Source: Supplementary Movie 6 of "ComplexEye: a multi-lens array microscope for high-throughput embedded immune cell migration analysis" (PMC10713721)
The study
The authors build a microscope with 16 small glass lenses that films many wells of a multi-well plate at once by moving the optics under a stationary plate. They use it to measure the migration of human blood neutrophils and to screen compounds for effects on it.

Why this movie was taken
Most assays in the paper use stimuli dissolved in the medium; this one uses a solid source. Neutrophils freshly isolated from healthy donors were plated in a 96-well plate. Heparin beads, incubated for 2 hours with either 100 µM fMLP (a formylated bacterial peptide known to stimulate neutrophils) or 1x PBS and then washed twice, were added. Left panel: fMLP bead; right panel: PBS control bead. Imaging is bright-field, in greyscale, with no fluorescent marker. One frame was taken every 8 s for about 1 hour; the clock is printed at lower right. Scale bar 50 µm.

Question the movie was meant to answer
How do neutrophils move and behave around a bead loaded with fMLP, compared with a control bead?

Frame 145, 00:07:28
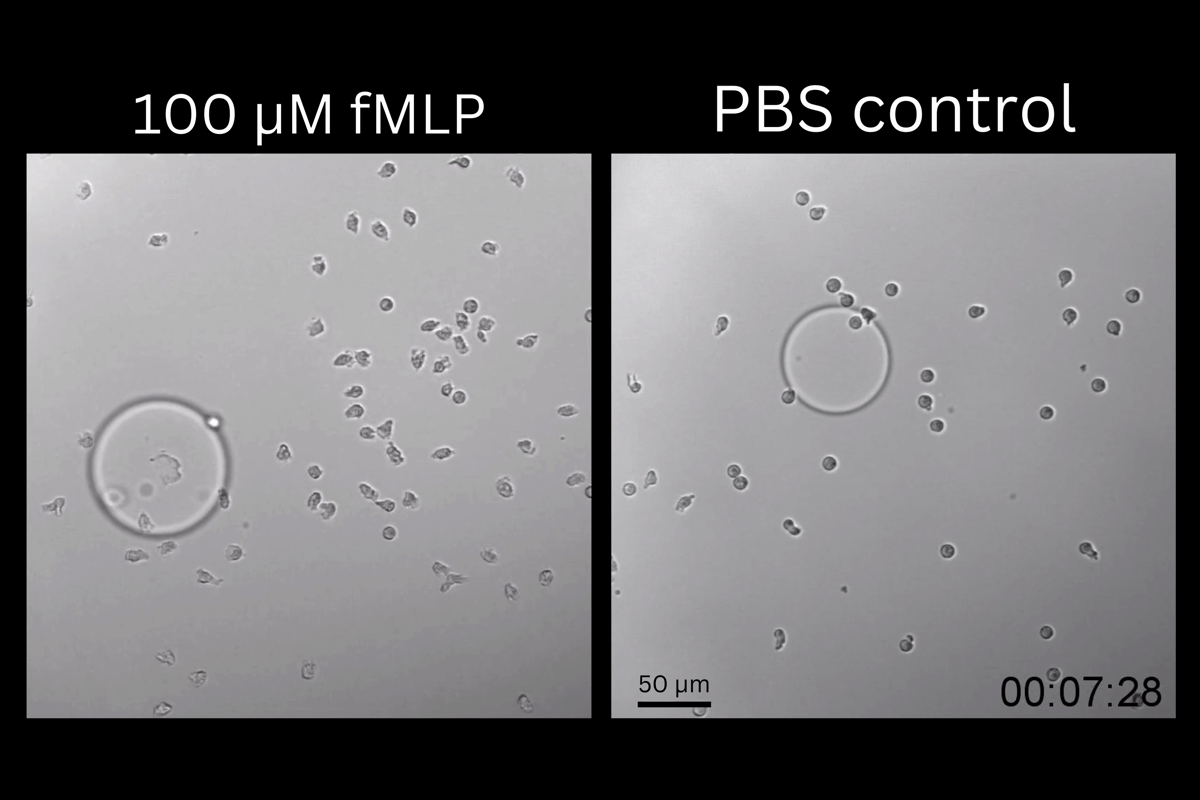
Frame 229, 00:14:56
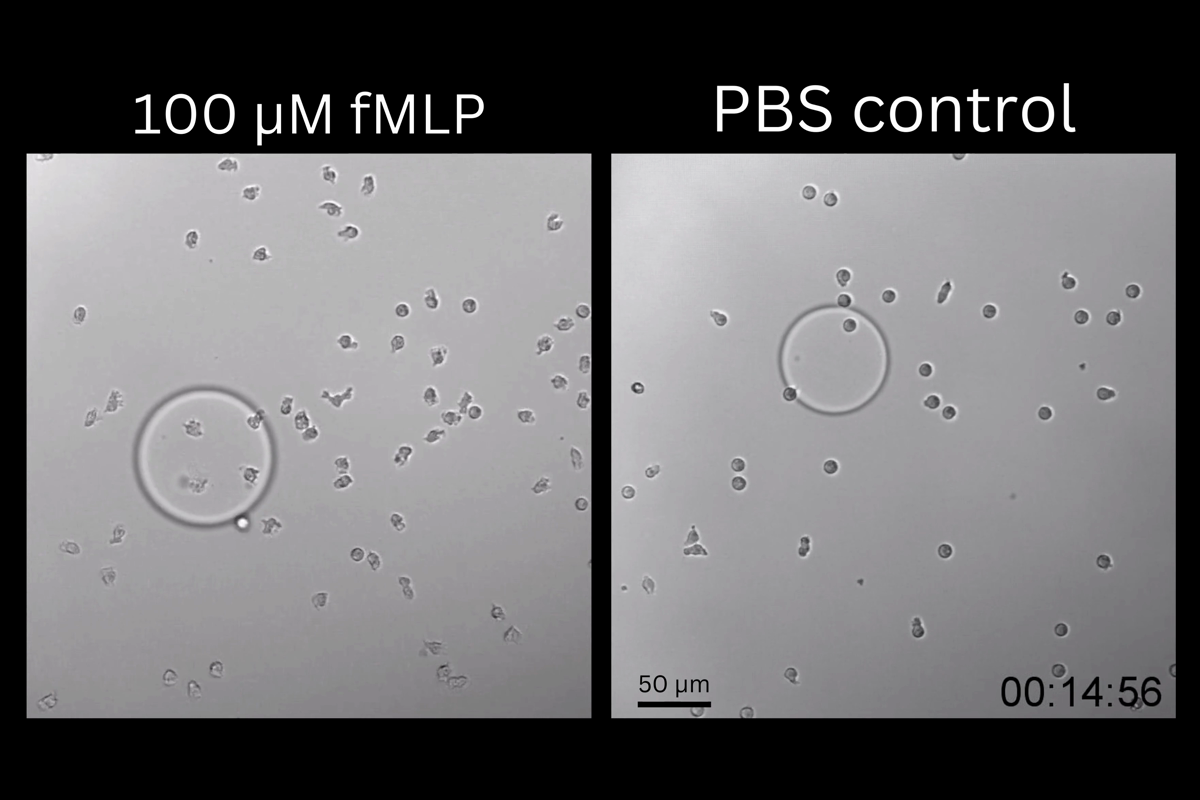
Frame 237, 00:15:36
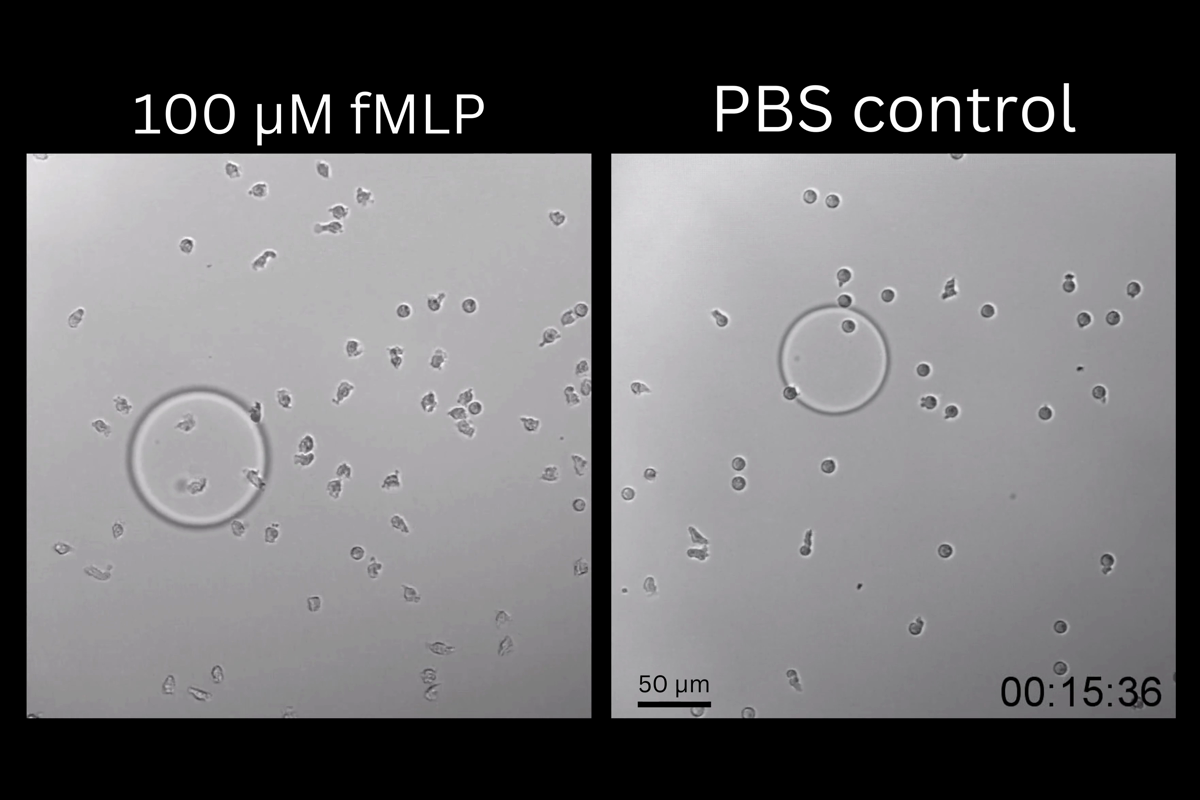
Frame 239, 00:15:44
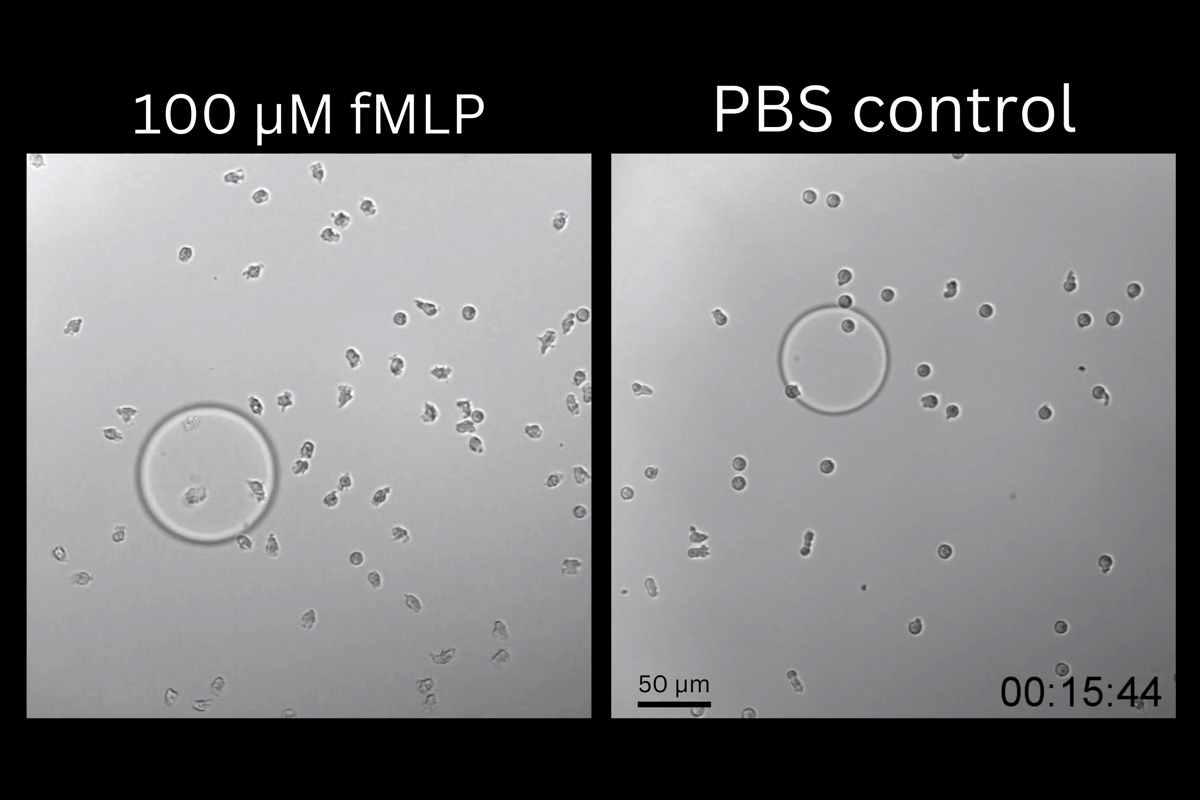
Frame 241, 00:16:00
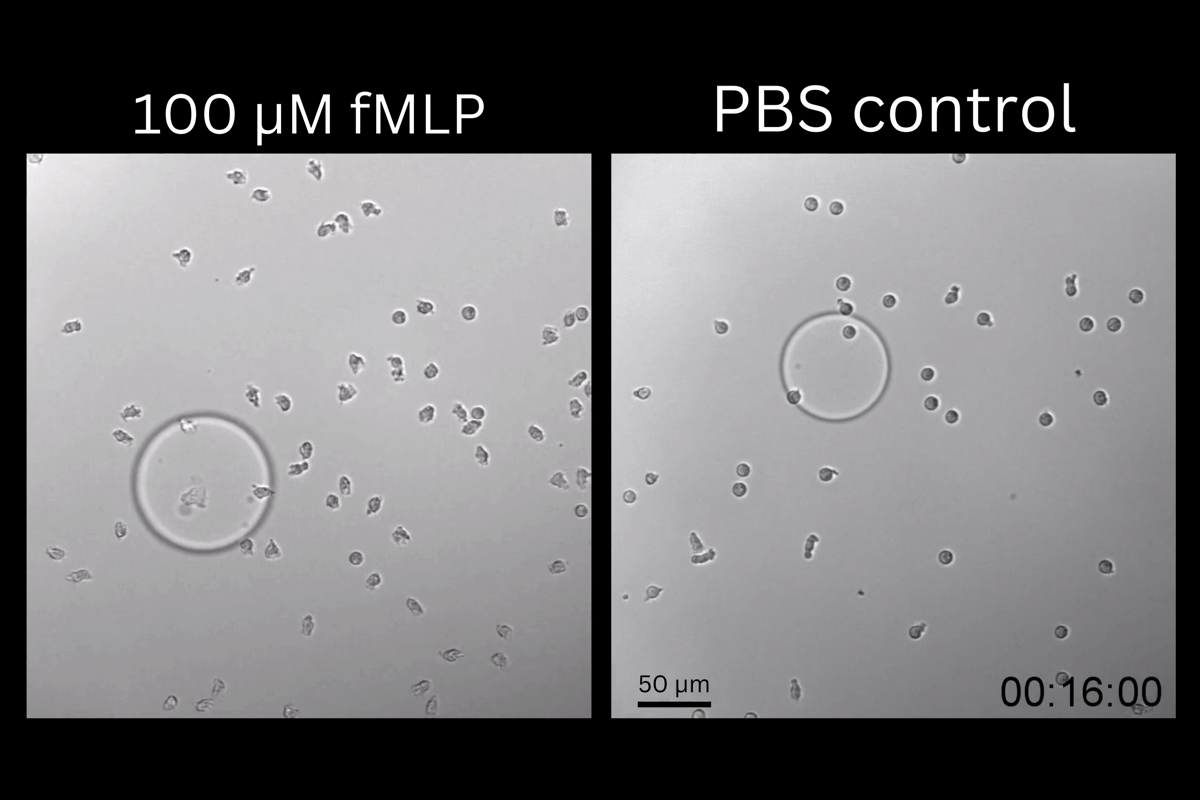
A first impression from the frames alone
The fMLP bead moves in stalls, reversals and jumps while the PBS bead stays put. Seen: the fMLP bead wanders, reverses, nearly stalls, and ends about 105 µm from its start. Late in the movie it makes one jump of about 25 µm in 11 s, while round neighbours hardly move. The PBS bead stays fixed. Known: neutrophils crawl at roughly 10-20 µm/min, so steady traction cannot produce such jumps. Inference: this could be stick-slip, in which adherent cells load a grip that gives way, or several cells in a tug-of-war. A loosely settled, larger bead that is knocked by plate or optics is the main rival. The 15:44 lurch came with a field offset, which supports the rival for that step. Nothing in the background predicts a moving source, and a moving source would change any gradient.

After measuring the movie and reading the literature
Bead among crawling white blood cells lurches about
One bead about 95 micrometres wide, loaded with a bacterial attractant, wandered nearly a millimetre in an hour among crawling neutrophils while one control bead stayed put; the lurches are not camera or plate shifts, and the cells probably move the bead, but this was not tested.

Two limits first. This is one fMLP bead against one smaller control bead, and the tests that would show cause (cell-free fMLP bead, matched control bead among moving cells, blocked adhesion or myosin) do not exist in the paper's movies; the two others opened have no beads. And the stick-slip reading came out unsupported: 15 separated jumps show no average loading or recoil.

Neutrophils were meant to come to the bead. Here the bead itself moves. Tracked in every image with field movement subtracted, it travelled 983 µm and ended 106 µm from its start. The control bead ended 7 µm away, no step above 0.8 µm. The 25 µm jump is real: frames 707-709, 16 s by the printed clock, field offset 0.1 µm, no net movement of 49 surrounding cells. Across 298 steps, size does not follow field offset (rho 0.03); only the 15:44 lurch contains one. The observation stands, with the jump time corrected and stalls mostly early, jumps mostly late.

What moves it? The texture under the bead stays with the floor in 35 of 49 steps above 5 µm and follows the bead in 4 (the ring gives 1.00). The bead mostly passes over those cells and is not carried. It also tends to step toward the side where more cells lie beneath it, in 210 of 298 steps (r = 0.29, null SD 0.05), after allowing for earlier motion. Against this, the bias is weaker for large steps and near chance if cell position is not centred (28 of 49), explains little (R² 0.18 with earlier motion), and neither cells outside the rim nor the number of bright rim cells predicts movement. Stretched rim cells and turning rim markers suggest gripping and rolling by eye, untested. So the cells probably move the bead; flow on a loose bead, or tipping off cells, is not excluded.

The paper neither describes nor plots the motion in what was opened (Supplementary Figs 4 and 5, their legends, main-text bead passages, peer review page 12). Supplementary Fig 5 scores cells arriving and leaving in crops that keep the bead in view, while the bead moved 25-29 µm between the printed stages: a practical warning for scoring contact. Collective transport of large objects is known in Dictyostelium (PMC6364505), whose authors suggest leukocytes as carriers. What may be new is the human neutrophil case with an attractant bead, seen once.

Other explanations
- Plate or optics knock, or panel offset (about 3%): steps do not follow offsets (n = 298) and cells stay still in the 707-709 jump. At its own 4 µm shift the PBS bead moved 0.8 µm. About 5 µm of the 15:44 lurch is field shift.
- Flow acting on a loose bead (about 17%). For: no free tracer, no cell-free bead; the only control bead is smaller and may be stuck. Against: reversals, bursts, bias toward under-bead cells.
- Bead perched on cells tips off when one moves, so gravity rolls it (about 15%). A 5 µm tall cell touches a 48 µm radius bead about 22 µm from its centre (geometry), near the largest jump. It predicts movement away from supporting cells; the measured bias is weakly the other way, but near chance for large steps when uncentred, so it stays open.
- Stick-slip recoil of loaded tethers (about 20%, a sub-case of the cell explanation): fits the 707-709 anecdote, not the average of 15 jumps.
- Tracking error: rejected (PBS median step 0.15 µm; jumps visible by eye).
- Repeated or dropped frames: 38 repeats exist and some steps span 16 s or more; they may inflate single steps but not 25 µm beside still cells.

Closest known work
Nearest, opened by passages: PMC6364505 (Dictyostelium "microtrucks"). Same: adherent amoeboid cells move particles, and many cells together move objects more than ten times a cell's size; single cells move objects up to five times their own size; leukocytes are suggested as carriers. Differs, and left as new: dispersed human neutrophils, an attractant-loaded bead, bursts over seconds, and the bead passing over cells that stay on the floor (35 of 49 large steps).
PMC4192594 (opened by passages): neutrophils recruited to bacteria-loaded agarose beads in mouse skin; no bead motion in the passages read.
PMC2483258 (not opened; search opening only): LTB4-loaded microspheres; nothing on source motion in the opening.
No search hit reported neutrophils moving a large bead. Later amoeba cargo-size papers I recall were not in this index and are unchecked.

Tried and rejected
- Plate or optics offset as cause: no correlation.
- Loading then recoil: no mean effect in 15 jumps.
- Number of bright rim cells driving speed: rho 0.23, p = 0.24 under circular shifts.
- Asymmetry of cells outside the rim: none.
- Under-bead bias as predictor of large jumps: 32 of 49 centred but 28 of 49 uncentred; 9 and 7 of 12 for >10 µm; not claimed for jumps.
- Bright rim-blob tracking as rolling test: pairing ambiguous (fractions -0.15 to 1.47), not used.
- Dark blurred spot inside the bead as roll marker: near-constant offset from centre, probably a lens image.
- Automated cell linking for still neighbours: jitter and swaps inflate paths.

